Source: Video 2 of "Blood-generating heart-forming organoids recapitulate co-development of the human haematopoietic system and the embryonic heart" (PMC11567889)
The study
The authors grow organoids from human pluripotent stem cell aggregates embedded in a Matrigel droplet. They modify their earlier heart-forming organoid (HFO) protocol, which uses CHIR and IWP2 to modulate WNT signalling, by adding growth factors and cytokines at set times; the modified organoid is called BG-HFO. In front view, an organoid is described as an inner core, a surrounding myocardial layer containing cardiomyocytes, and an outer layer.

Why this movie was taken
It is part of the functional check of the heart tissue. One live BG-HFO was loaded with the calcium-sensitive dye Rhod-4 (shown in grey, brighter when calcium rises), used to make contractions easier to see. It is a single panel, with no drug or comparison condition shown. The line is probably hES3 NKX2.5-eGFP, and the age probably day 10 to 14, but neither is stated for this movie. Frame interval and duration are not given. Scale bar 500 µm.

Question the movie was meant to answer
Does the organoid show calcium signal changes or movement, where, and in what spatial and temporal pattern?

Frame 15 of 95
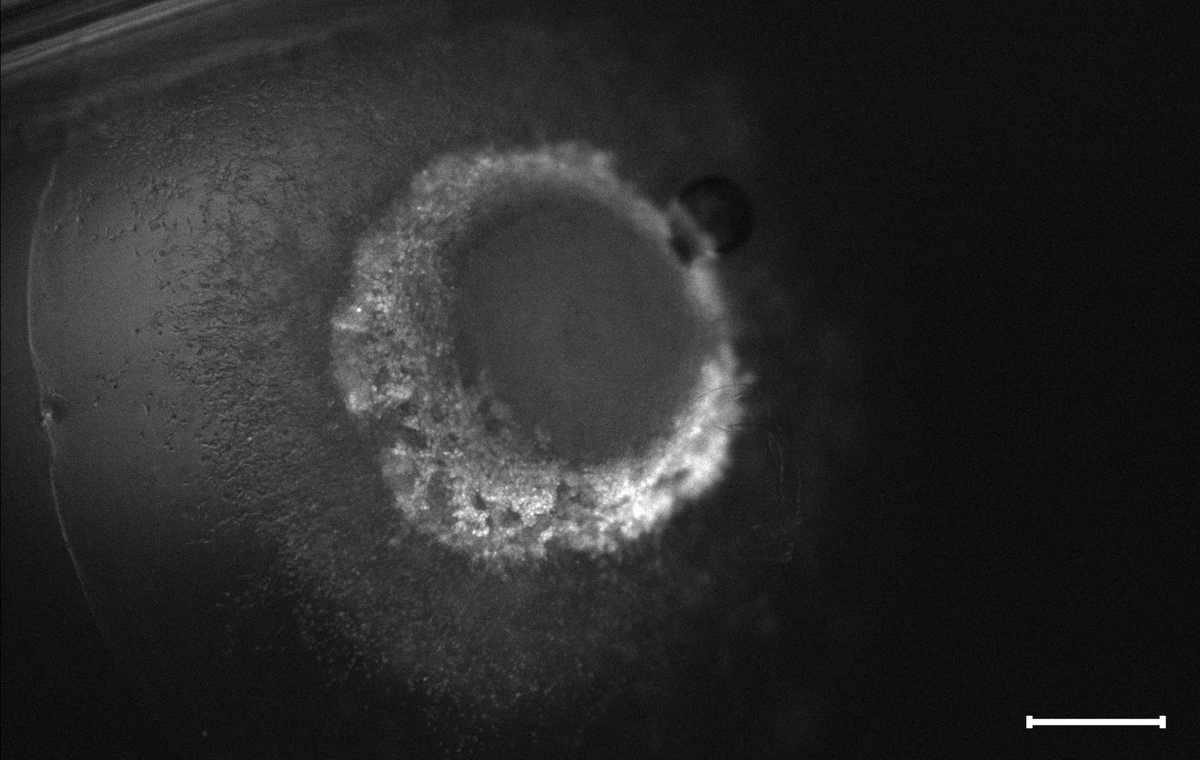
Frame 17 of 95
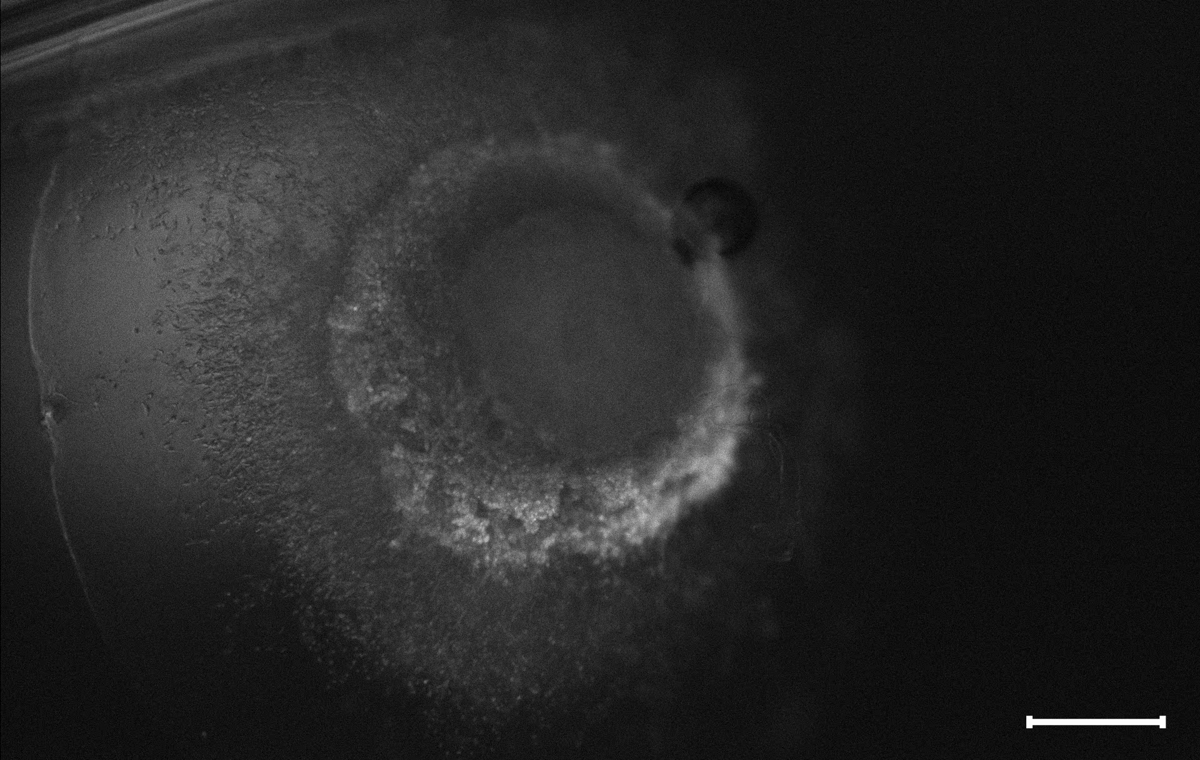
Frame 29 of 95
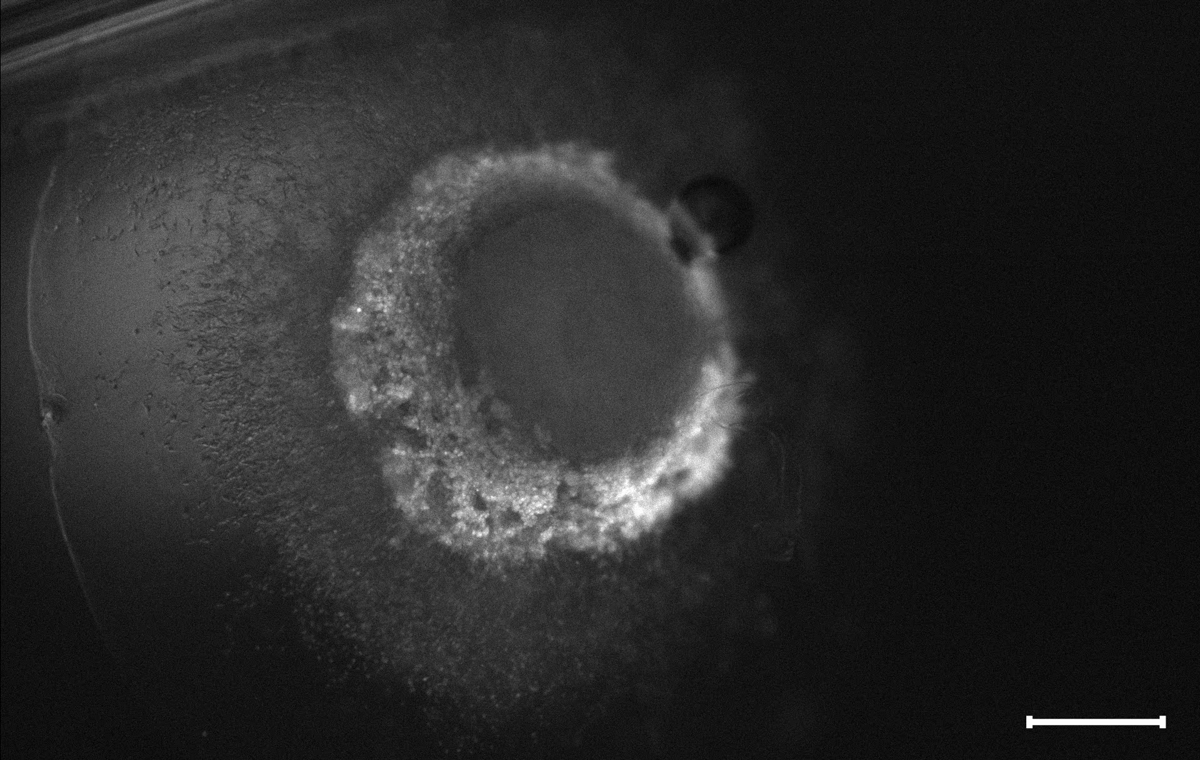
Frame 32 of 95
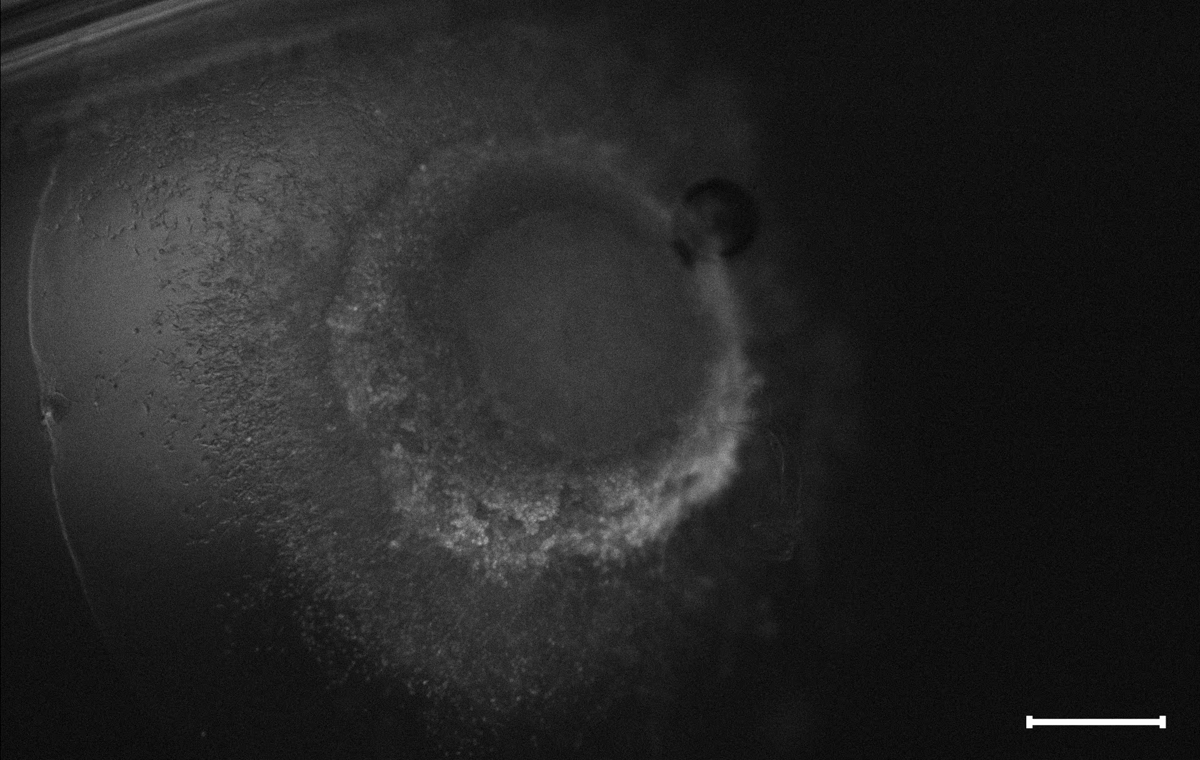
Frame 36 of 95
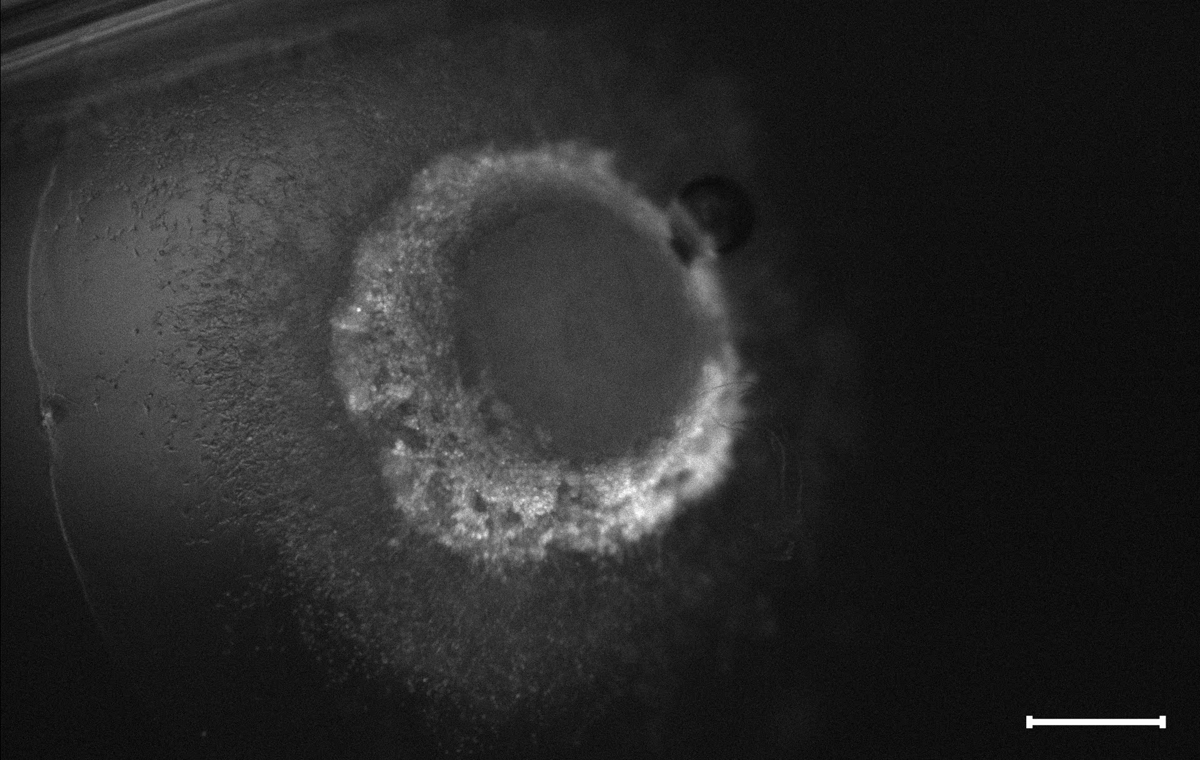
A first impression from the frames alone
A single cell appears to run its own slow calcium rhythm inside beating myocardium. This spot brightens over several frames while surrounding myocardium fades or rests (frames 33-35, 59-65 and 89 on the sheets; also near frame 7 in the notes). The episodes are about 27, 27 and 30 frames apart, while the ring beats every five to twelve. At frame 36 the spot still stands out as the ring fires, so that beat does not seem to end its episode. Movement is a weak explanation because the tissue is nearly still in late rest. Inference: it could be a poorly coupled cardiomyocyte, an endothelial or stromal cell with slow store-release oscillations, or a cell type promoted by the added cytokines. Four episodes are few, and some during systole could be masked.

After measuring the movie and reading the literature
Slow calcium pulses that skip most heartbeats
In one beating human heart organoid, a spot one to a few cells wide shows four slow calcium pulses during twelve beats of the surrounding muscle, so it does not follow each beat, but whether it keeps its own clock or is set off by some of the beats cannot be settled from this short movie.

Two limits come first. With four pulses in a movie of unknown frame interval, a free-running cell cannot be told from one triggered by some beats. And one grey channel cannot say what the cell is.

What is seen is solid. The heart-muscle ring flashes together twelve times in 95 frames. One spot at its lower left rim, about 31 µm wide with blur, shows only four pulses. They have nearly the same rise, reach 27-34 grey levels above the subtracted surroundings against a noise of about 2, and start near frames 6, 32, 59 and 89. Three are seen to fade fully; the fourth runs off the end. Movement does not explain them: the contrast is greatest with no measured displacement. The third runs its course almost entirely between two beats, and a beat arriving during the second leaves the tracked excess about unchanged (51, then 54 and 52), although tracking is poor at peak contraction and untracked measures dip. A small beat response is not excluded.

So the spot does not follow the ring beat for beat. That it has its own clock is less sure. The pulses are 26-30 frames apart and trail the last beat by varying times (2.8-6.6 frames), which favours self-timing. But the beats just before the pulses (2, 28, 56, 82) are exactly those expected if a beat starts a pulse and the cell then ignores beats for 17 to 26 frames. My earlier chance test did not address this and is withdrawn. I put self-timing at about 65%.

The spot is not unique, which the first reader missed. Two further sites here brighten slowly off the beat, one with extra smaller peaks. In Video 1, one clump of ten sites traced fires twice cleanly, both times 17 frames after a beat peak; four others fire once. Video 5 has one clear event, Video 3 is too dim, and the candidates plotted from dye-free Video 6 follow the beat. The regular four-pulse rhythm itself was found in no other movie.

The outer layer holds endothelial, mesenchymal and blood cells; a poorly coupled cardiomyocyte is at least as likely. The paper's rates would put the spacing very roughly at 4-12 s, an inference only.

The paper describes whole-organoid beating only. The nearest result, asynchronous calcium oscillations in the mouse cardiac crescent, precedes beating. What remains new is modest: similar slow pulses beside synchronised human myocardium. A recording of minutes, pacing the ring at several rates, HFO controls and staining of the same cells would decide.

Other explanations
1. Beat-triggered with a long recovery (about 30%). Strong point for it, worked out by hand from the beat starts in a check: if one beat sets off a pulse and the cell then ignores beats for between 17 and 26 frames, the predicted trigger beats are exactly 2, 28, 56 and 82, the four beats that precede the four pulses. Those beats are themselves regularly spaced (26, 28, 26), so the regularity test in a check (1 of 330 choices of four beats) does not count against this rival: the one choice is this very set. In Video 1, the clump at (333,343) also begins both of its events 17 frames after a beat peak (2 to 19; 51 to 68), though the beat peaking at 33 has no event. Against it: delay varies more than twofold at the main spot.
2. Movement, focus or bright debris (about 2%). Against: the spot-to-annulus ratio goes from 1.17 to 1.88 at zero displacement.
3. Sick cell, dye artefact or light-induced response (about 3%). Against: repeated pulses of similar height, three returning to baseline. Light-induced signalling in a healthy cell cannot be tested.
4. Store-release oscillation in a stromal cell: known, but the one such dataset opened is slower (0.31-0.75 per min, 40-90 s long). The comparison is weak because the frame interval is unknown.
5. Poorly coupled cardiomyocyte: position in the rim; isolated hES cardiomyocytes have scattered intervals (1.57 ± 1.18 s), and dissociated BG-HFO cardiomyocytes have long spontaneous action potentials. No independent twitch was tested.

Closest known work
Nearest: PMC5059139 (opened), spontaneous asynchronous calcium oscillations in single cells of the mouse cardiac crescent. Same: slow, single-cell, not synchronised. Differs: before any beating, mouse embryo, consecutive events at one site rarely seen within 20 s. Left as new: repeated slow pulses at one small site next to already synchronised human organoid myocardium.
PMC8192303 (opened), parent HFO paper, same dye: circular or wave-like beating only in the passages read; its videos were not viewed, so the effect may also be present there.
PMC7646077 (opened): regular slow oscillations in human cardiac stem cells in 2D, NCX and IP3 dependent, slower.
PMC8178324 (opened): isolated hES cardiomyocytes with scattered intervals, clusters synchronised; measured by motion.
Abstracts only: PMC13271624 (weak coupling in hiPSC cardiomyocytes), PMC8533133 and PMC5397732 (mesenchymal oscillations), PMC12657418 (macrophages in heart organoids).

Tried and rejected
Regularity null (1 of 330 sets): withdrawn as evidence against beat triggering, because the single qualifying set is the set of beats that precede the pulses. 'No beat response in the spot': narrowed, since the tracked excess reaches 20-21 just after some beats. 
Untracked spot-minus-annulus peaks at ordinary beats too (frames 3, 14-15, 20, 74), and at (422,167) it gives smaller extra peaks at frames 38-39, 54-55 and 84-86, so that site is not a clean slow rhythm. 
Video 1: of 10 sites traced, one, (333,343), shows two strong clean repeats; (797,518), (446,616), (445,388) and (680,109) show a single event; (426,541) follows the beats and has one extra event; (515,132) and (341,397) have events both off and near beats; (758,291) and (357,410) are weak. 
The whole-movie residual search also picks drift at (483,580) and movement near the bubble, so it is not a census. z alone does not separate dye from eGFP movies (Video 6 reaches 10.1), so timing was used instead. Scripts in checks failed (29 in part) and were rerun.

